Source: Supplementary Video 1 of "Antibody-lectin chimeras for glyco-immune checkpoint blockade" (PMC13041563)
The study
The authors build chimeric molecules (AbLecs) that join a tumour-targeting antibody arm to a glycan-binding domain from an immune lectin receptor such as Siglec-7, and test how they affect the response of human immune cells to cancer cells.

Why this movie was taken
It is one of three matched movies of a phagocytosis assay, each with a different treatment; here it is Siglec-7-Fc, the lectin decoy receptor without the antibody arm (the others are trastuzumab and the trastuzumab x Siglec-7 AbLec). Primary human macrophages (not dye-labelled) are co-cultured with SK-BR-3 breast cancer cells stained with pHrodo red, a pH-sensitive dye that fluoresces more in acidic compartments such as phagosomes. Grey is phase contrast; red is pHrodo. Single panel, Incucyte live-cell imager, 10x objective. The methods give about 10,000 macrophages and 20,000 target cells per well, reagents at 25 nM, and images every 1 h. The printed clock runs from 0 to 5 h. Scale bar 400 µm; printed field 1.75 x 1.29 mm.

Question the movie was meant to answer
With Siglec-7-Fc present, does the red pHrodo signal in the co-culture change over 5 h, and if so where and how much?

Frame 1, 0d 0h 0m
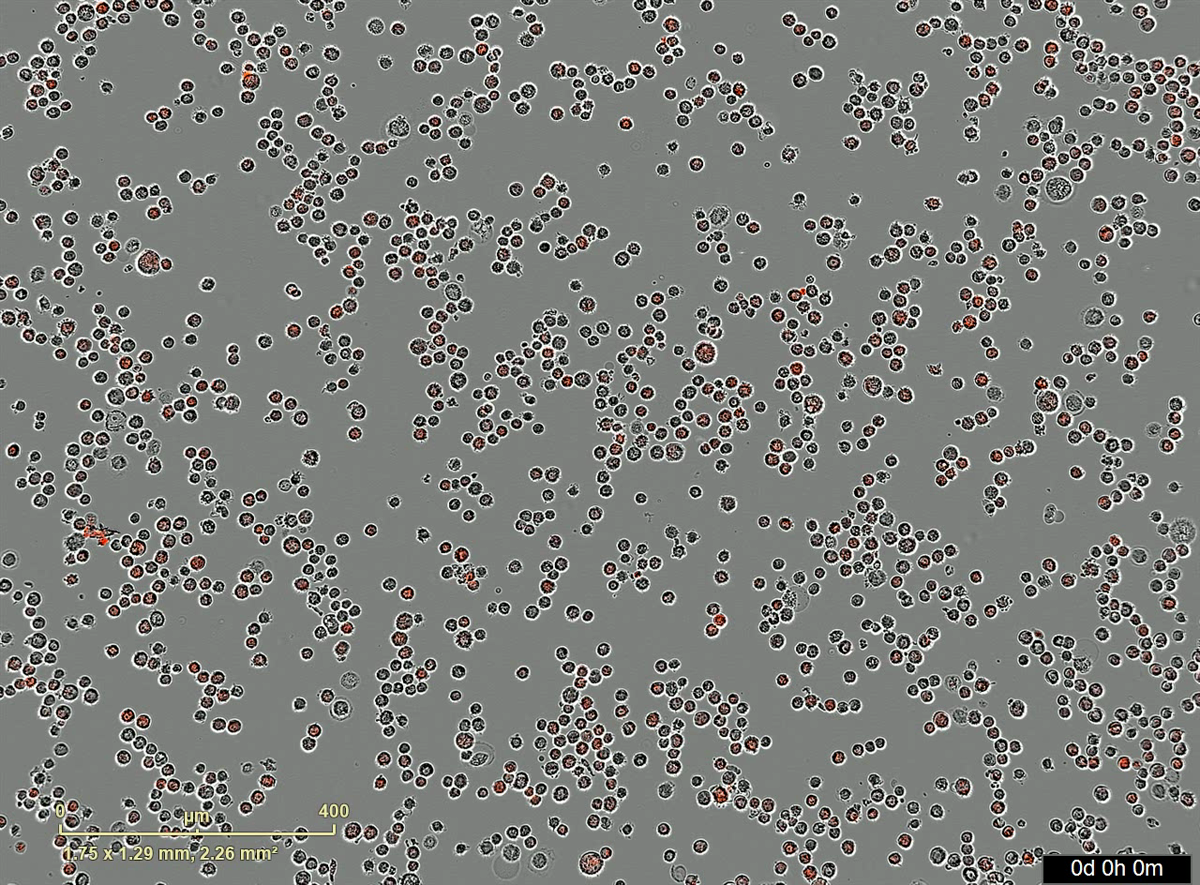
Two human cell types share this well: unlabelled primary macrophages and SK-BR-3 breast cancer cells carrying pHrodo. A macrophage that engulfs a target normally draws it into a phagosome that acidifies over tens of minutes, so pHrodo should brighten in compact spots inside the eater. Uptake of antibody-coated targets is driven by IgG engaging macrophage Fcγ receptors, and restrained when tumour sialoglycans engage inhibitory Siglecs, which signal through SHP phosphatases. Siglec-7-Fc could mask those sialoglycans, but it has no HER2-binding arm to concentrate it on the tumour cell, and in other work it bound SK-BR-3 far less than another breast cancer line (PMC11628485). At 25 nM it probably covers few ligands. The test is whether this decoy alone releases phagocytosis.

At time zero the cells look freshly settled: nearly all are round, singly or in chains and loose clusters. Only a few pale, granular cells, probably macrophages, already have a thin skirt or veil. Shape therefore doesn't reliably separate eater from target. Nearly half of the cells carry faint, speckled pHrodo, and a few larger cells and clumps are brighter; the brightest clump already touches a pale, granular cell. This is probably baseline dye fluorescence, including dye in the tumour cells' own acidic vesicles, though uptake before the first image can't be excluded. A few swollen, pale or blebbed cells look damaged. Engulfment must show as a rise above this starting signal.

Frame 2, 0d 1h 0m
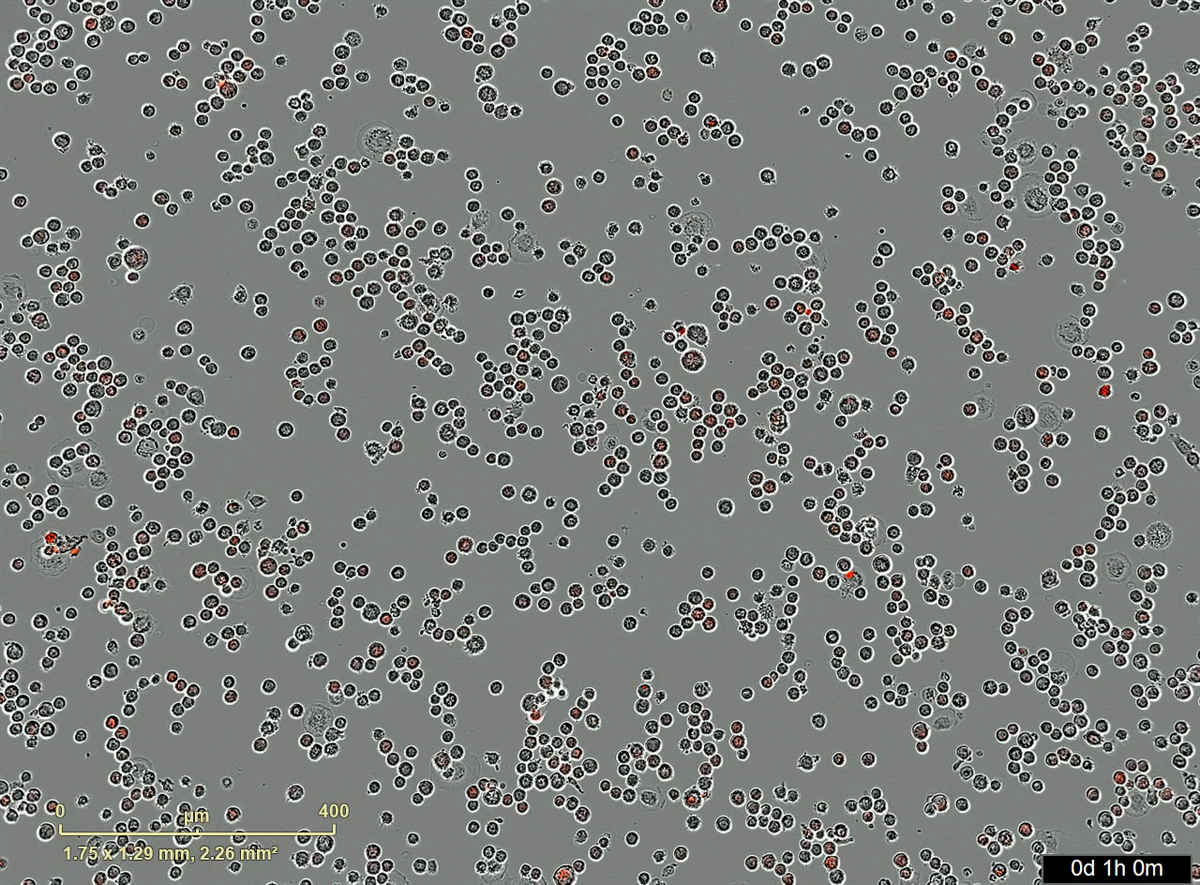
The co-culture shows no general burst of phagocytosis in its first hour. Instead, the faint, speckled pHrodo carried by many round cells falls by a little over half. The same baseline loss occurs in the matched trastuzumab and AbLec wells, so it isn't caused by the decoy; the labelled cells are perhaps restoring internal pH after staining and handling, or losing dye, and warming could contribute. A focus change is less likely, because compact spots become as bright as any at the start.

Against that lower baseline, about ten intense pHrodo sites stand out, several of them new. One lies at the edge of a pale, granular cell touching round neighbours, as an early acidic phagosome might, though a dying target or stuck debris would look similar. At two other places a small granular cell, dark at time zero, is replaced by an intensely pHrodo-filled one about 15–18 µm across. If these are the same cells, a round macrophage that has just eaten and an acidifying, dying target are both possible. In the pHrodo-filled cell among the brightest at the start, the diffuse signal has shrunk to one compact patch inside a larger round, granular body.

The granular cell that already touched the bright clump has spread beneath it to nearly 60 µm, with little change in the clump's signal. More cells have flattened with thin, wide skirts, probably macrophages attaching, so some pale cells that looked damaged may have been starting to spread. Much of the apparent displacement is a shared shift of the whole field, but round cells also regroup, so only some pairs can be followed.

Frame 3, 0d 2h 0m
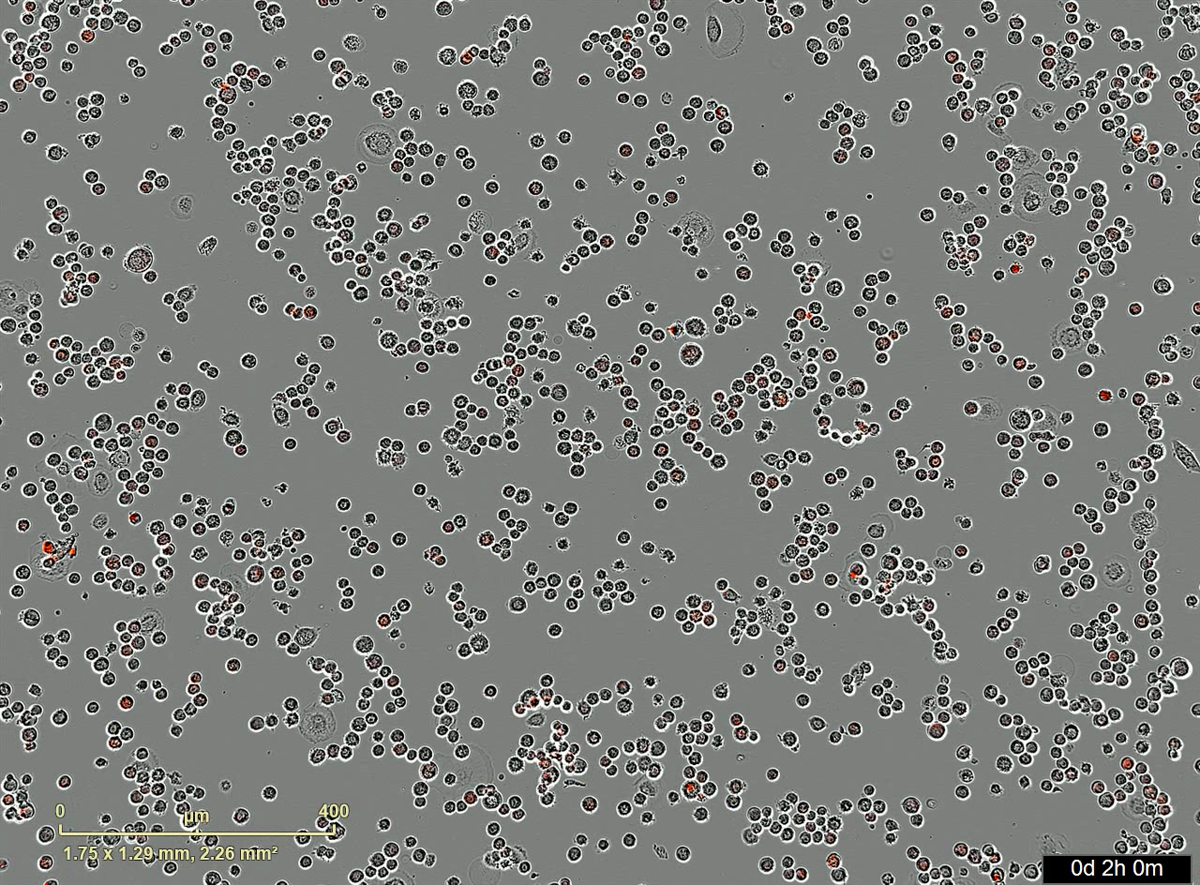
Over this hour the macrophages seem to be getting ready to eat more than actually eating. More granular cells have flattened, with broad, thin skirts and a few elongated bodies, as expected when macrophages adhere and extend actin-driven lamellae. Round cells keep regrouping around them, but pHrodo stays roughly level: the earlier dimming has largely stopped, and no field-wide rise replaces it. In the trastuzumab well over the same hour, pHrodo rises by more than half, so the assay can report uptake at this stage.

The spot at the pale cell's edge is no stronger as an engulfment candidate. The pale cell now appears to have a wide veil, and a round cell carrying the spot lies within that outline, but a target resting on top would look the same, and the spot has weakened by about a third. Two other sites deserve more weight. A small, isolated round cell that had no detectable pHrodo until now carries an intense, off-centre patch, and the large round, granular cell holds a stronger compact patch than an hour ago. Both would fit a phagosome acidifying inside a still-round macrophage; a labelled cell acidifying as it dies, or concentrating dye in its own lysosomes, would also fit.

The intense, isolated cells from the last frame persist. Lack of a spread outline around them doesn't exclude an eater, because many intensely pHrodo-filled cells in the antibody-treated wells are round too. Contact seems not to be limiting. The decoy's Fc is not anchored to HER2 on the targets, so it probably engages Fcγ receptors too weakly to drive engulfment.

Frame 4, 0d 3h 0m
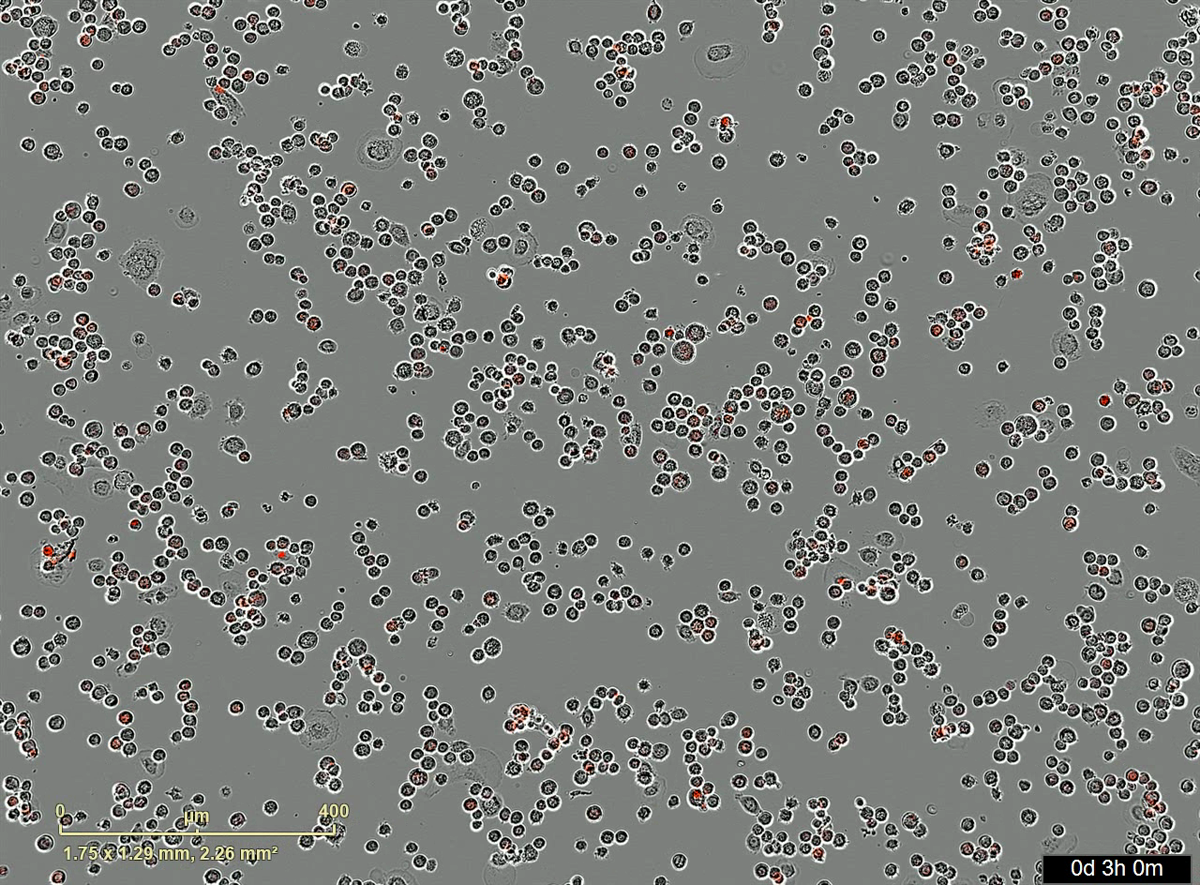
Phagocytosis may be starting in a few places, while most of the co-culture stays quiet. Intense pHrodo sites rise from about 9 to 15, and total signal goes up by about a third, all from bright, compact sites; most round cells remain dim and separate. One new intense spot lies over a pale, thinly spread cell where there was no signal an hour ago, which would fit a captured, acidifying fragment. Another cluster lies beside a granular, spread cell, where some of the neighbouring round cells have gathered into a tight, phase-bright knot containing pHrodo. Macrophages pulling in targets and acidifying them could produce this, but stacked or dying tumour cells could too. The large round, granular cell and the isolated round cell both keep their compact patches, so these are lasting compartments rather than flickers.

The veiled cell weakens further as an example of engulfment: its veil remains broad, but the fading spot and a pHrodo-bearing round cell sit at its margin. The target may have been only resting on it, or the macrophage may have taken just a fragment.

Cells are still spreading. One large, rounded cell, about 37 µm across, has flattened into a granular, fringed body of about 65 µm, and its speckled pHrodo has dropped below detection. Because it carried dye-like speckles before, it may be a labelled tumour cell attaching rather than a macrophage, so a spread shape alone doesn't identify an eater. Basal, antibody-independent uptake could explain the scattered new spots: the gain remains far below that in the matched wells, and this well alone cannot show that the decoy caused it.

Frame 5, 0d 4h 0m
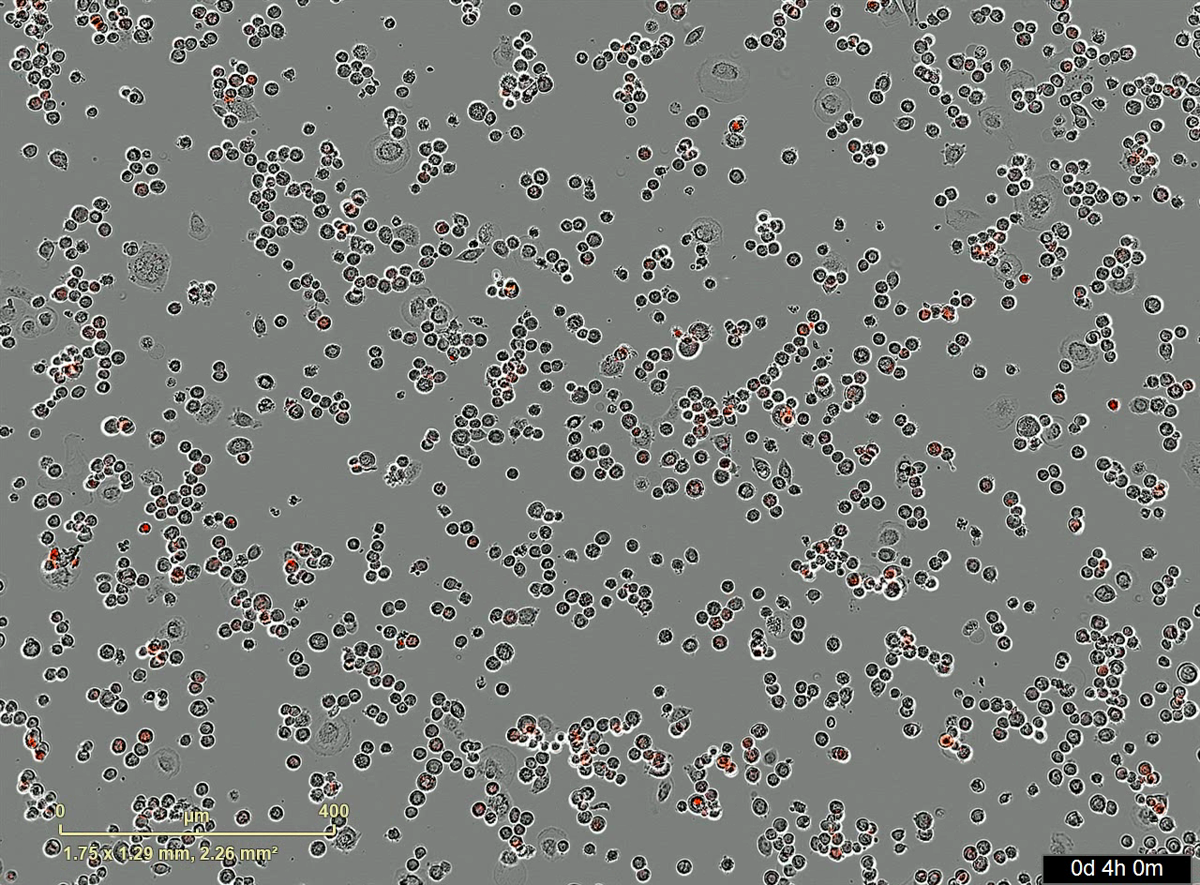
Engulfment remains a local possibility rather than a response of the whole culture: total pHrodo changes by only a few per cent over this hour, and most round cells are still dim and separate. The earlier intense sites persist, some fading slightly, while the patch in the isolated round cell brightens. The clearest new change is in a large, round, granular cell within a crowded group: its scattered pHrodo speckles give way to a compact patch about twice as strong, part of it ringing a small round body at the cell's edge. A macrophage merging and acidifying phagosomes could do this, but so could a tumour cell concentrating dye in its own lysosomes, or a second cell lying on top.

Elsewhere, several granular, angular cells carry pHrodo within or at their edges, so contact or partial uptake is as likely as whole-cell engulfment. The spot that appeared over a thin, spread cell is still bright, but it now lies where that cell meets a round neighbour. Separate clusters have also drawn together into larger knots, which concentrates signal without requiring new acidification.

More spindle-shaped and spread cells appear, probably mostly macrophages still polarising and adhering. Spread cells are increasingly in contact with targets, yet pHrodo rises little, consistent with weak pro-engulfment signalling when the decoy lacks a HER2-binding arm.

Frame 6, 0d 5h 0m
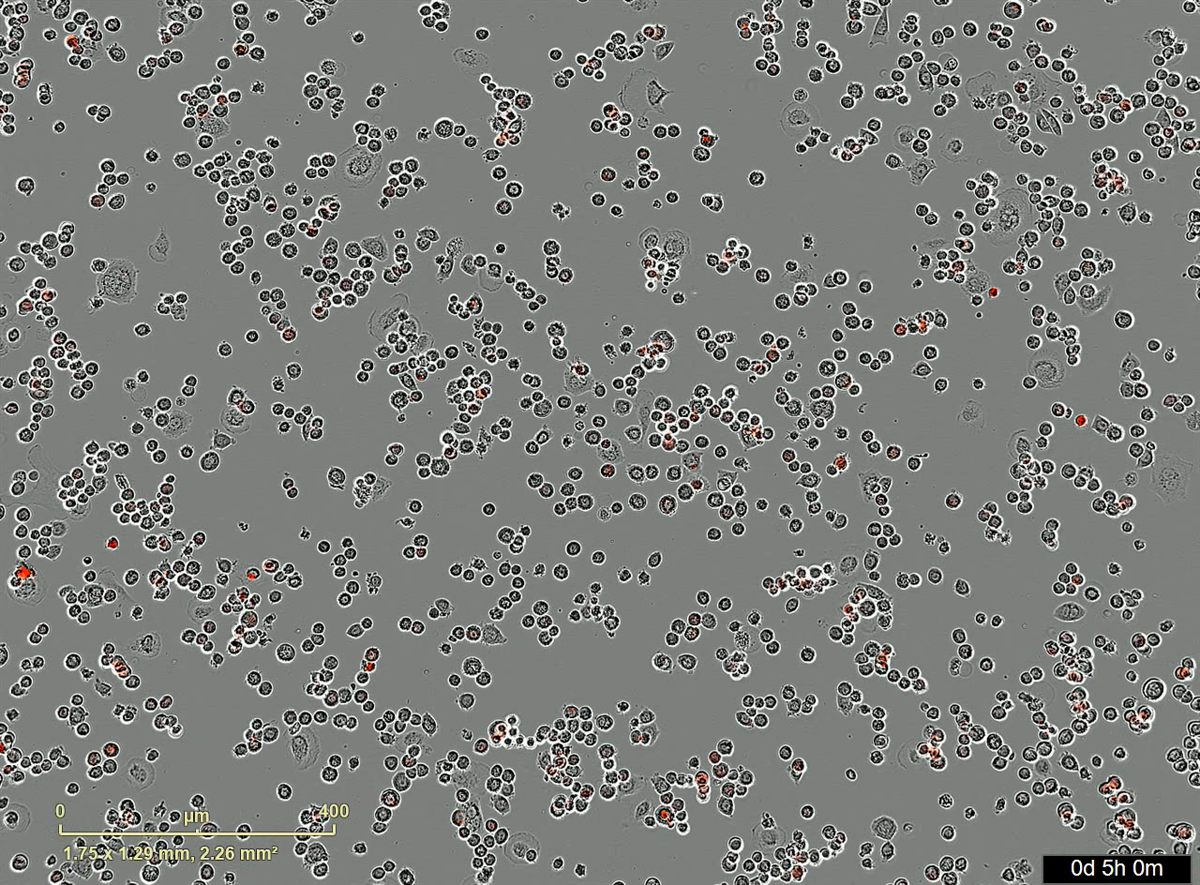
Cells keep spreading, but the co-culture ends its five hours without a broad phagocytic response. Total pHrodo is flat over this hour, and intense sites number about 12, against 16 an hour ago. A large macrophage-like cell with a round outline an hour ago is now angular, with a broad lamella, so adhesion and actin remodelling continue; a pHrodo-bearing round cell that touched its edge now overlaps its margin, which could be early uptake or simple overlap. The whole field also shifts together, so not all displacement is migration.

The large granular cell I highlighted last time now looks flat and angular. Its pHrodo patch is less than half as strong and sits mainly at the margin beside round cells. That weakens my phagosome-merging reading and favours surface contact or overlap. By contrast, the other large round, granular cell still holds its compact internal patch, and the isolated round cell that gained pHrodo remains bright; these are the best remaining candidates for acidified compartments. The bright clump lying on a spread cell since the first hour has been gathered in: its long strand is gone and its pHrodo is drawn into one intense mass. The total is only back to its starting level, so this may be a macrophage handling labelled debris rather than a new meal.

After the first-hour dimming, pHrodo shows only scattered local gains and no field-wide rise. At this time the matched trastuzumab and AbLec fields carry about three and nine times as much signal. Siglec-7-Fc alone therefore probably gives little pro-engulfment drive, though rare basal uptake remains possible, and its own effect needs an untreated well.

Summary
Macrophages eat tumour cells when activating signals, such as antibody engaging Fcγ receptors, outweigh inhibitory ones, including sialoglycans acting through Siglecs. pHrodo on an engulfed SK-BR-3 cell should brighten as the phagosome acidifies. Siglec-7-Fc may mask some sialoglycans but has no HER2-binding arm.

At 0 h almost all cells were round, in chains and loose clusters, and nearly half carried faint, speckled pHrodo. By 1 h that baseline had fallen by more than half, as it did in the matched wells, perhaps through pH recovery or dye loss. From 1 to 5 h more cells flattened into granular, wide-skirted, spindle or angular forms, probably mostly macrophages adhering and spreading. A few intense, compact pHrodo sites arose from 1 h and more at 3 h, then their number levelled off. Most round cells stayed dim. Two eye-catching engulfment candidates, the veiled cell and a large granular cell in a crowded group, weakened when their signal later lay at the cell margin. Two quieter ones held: a large round, granular cell with a compact internal patch from 1 h, and an isolated round cell that gained an intense patch between 1 and 2 h. Contact brought no general engulfment.

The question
PHrodo changes, but the net change is a fall. Measured from the displayed signal above a fixed threshold, it drops about 60% between 0 and 1 h, dips slightly more at 2 h, rises by about a third at 3 h, and then stays level to 5 h, at slightly under half its starting value and about 15% above 1 h. The late rise comes from bright, compact sites (about 9 at 2 h, 12–16 at 3–5 h) in knots, in single round cells and beside some spread cells; the faint signal of most cells does not recover.

In the matched fields, total pHrodo from 1 to 5 h rises about 1.7-fold with trastuzumab and 2.4-fold with the AbLec, reaching about three and nine times the 5 h level here. Intense sites at 5 h number about 55 and 135. The same measurement therefore detects strong responses, and this decoy well has little by comparison. Each is one field with its own starting signal, so the ratios are approximate. The movie does not prove engulfment in any one cell, nor separate the decoy from basal uptake; that needs an untreated well.

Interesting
First, a few small, isolated round cells become intensely pHrodo-positive at places where a dark cell sat before, by 1 or 2 h, and stay bright to 5 h. They could be round macrophages holding an acidified meal, since many bright cells in the antibody-treated wells are also round, or dying tumour cells that nobody clears. Confidence is moderate for the change, low for its cause; a viability dye, annexin V and labelled macrophages would test it.

Second, late pHrodo is often found in tight, phase-bright knots that form from looser groups, and one clump on a spread cell is drawn into a single mass at 5 h without exceeding its starting signal. Macrophages may be gathering targets and debris, or tumour cells may be adhering and dying together. The clustering is fairly clear, its cause uncertain. Two-colour labelling, imaging every few minutes and tumour-only wells would distinguish these.

Third, spread cells remain a minority at 5 h, roughly a tenth by eye, fewer than the one-third of cells expected to be macrophages. Many macrophages may still be round, so the assay may partly sample recovery from replating. Some spread cells could be tumour cells: one large cell carried speckled pHrodo before it flattened at 3 h and then lost it. Confidence is low without markers. CD14 or CD11b labelling, and pre-adhered macrophages compared with fresh ones, would test whether spreading limits uptake.

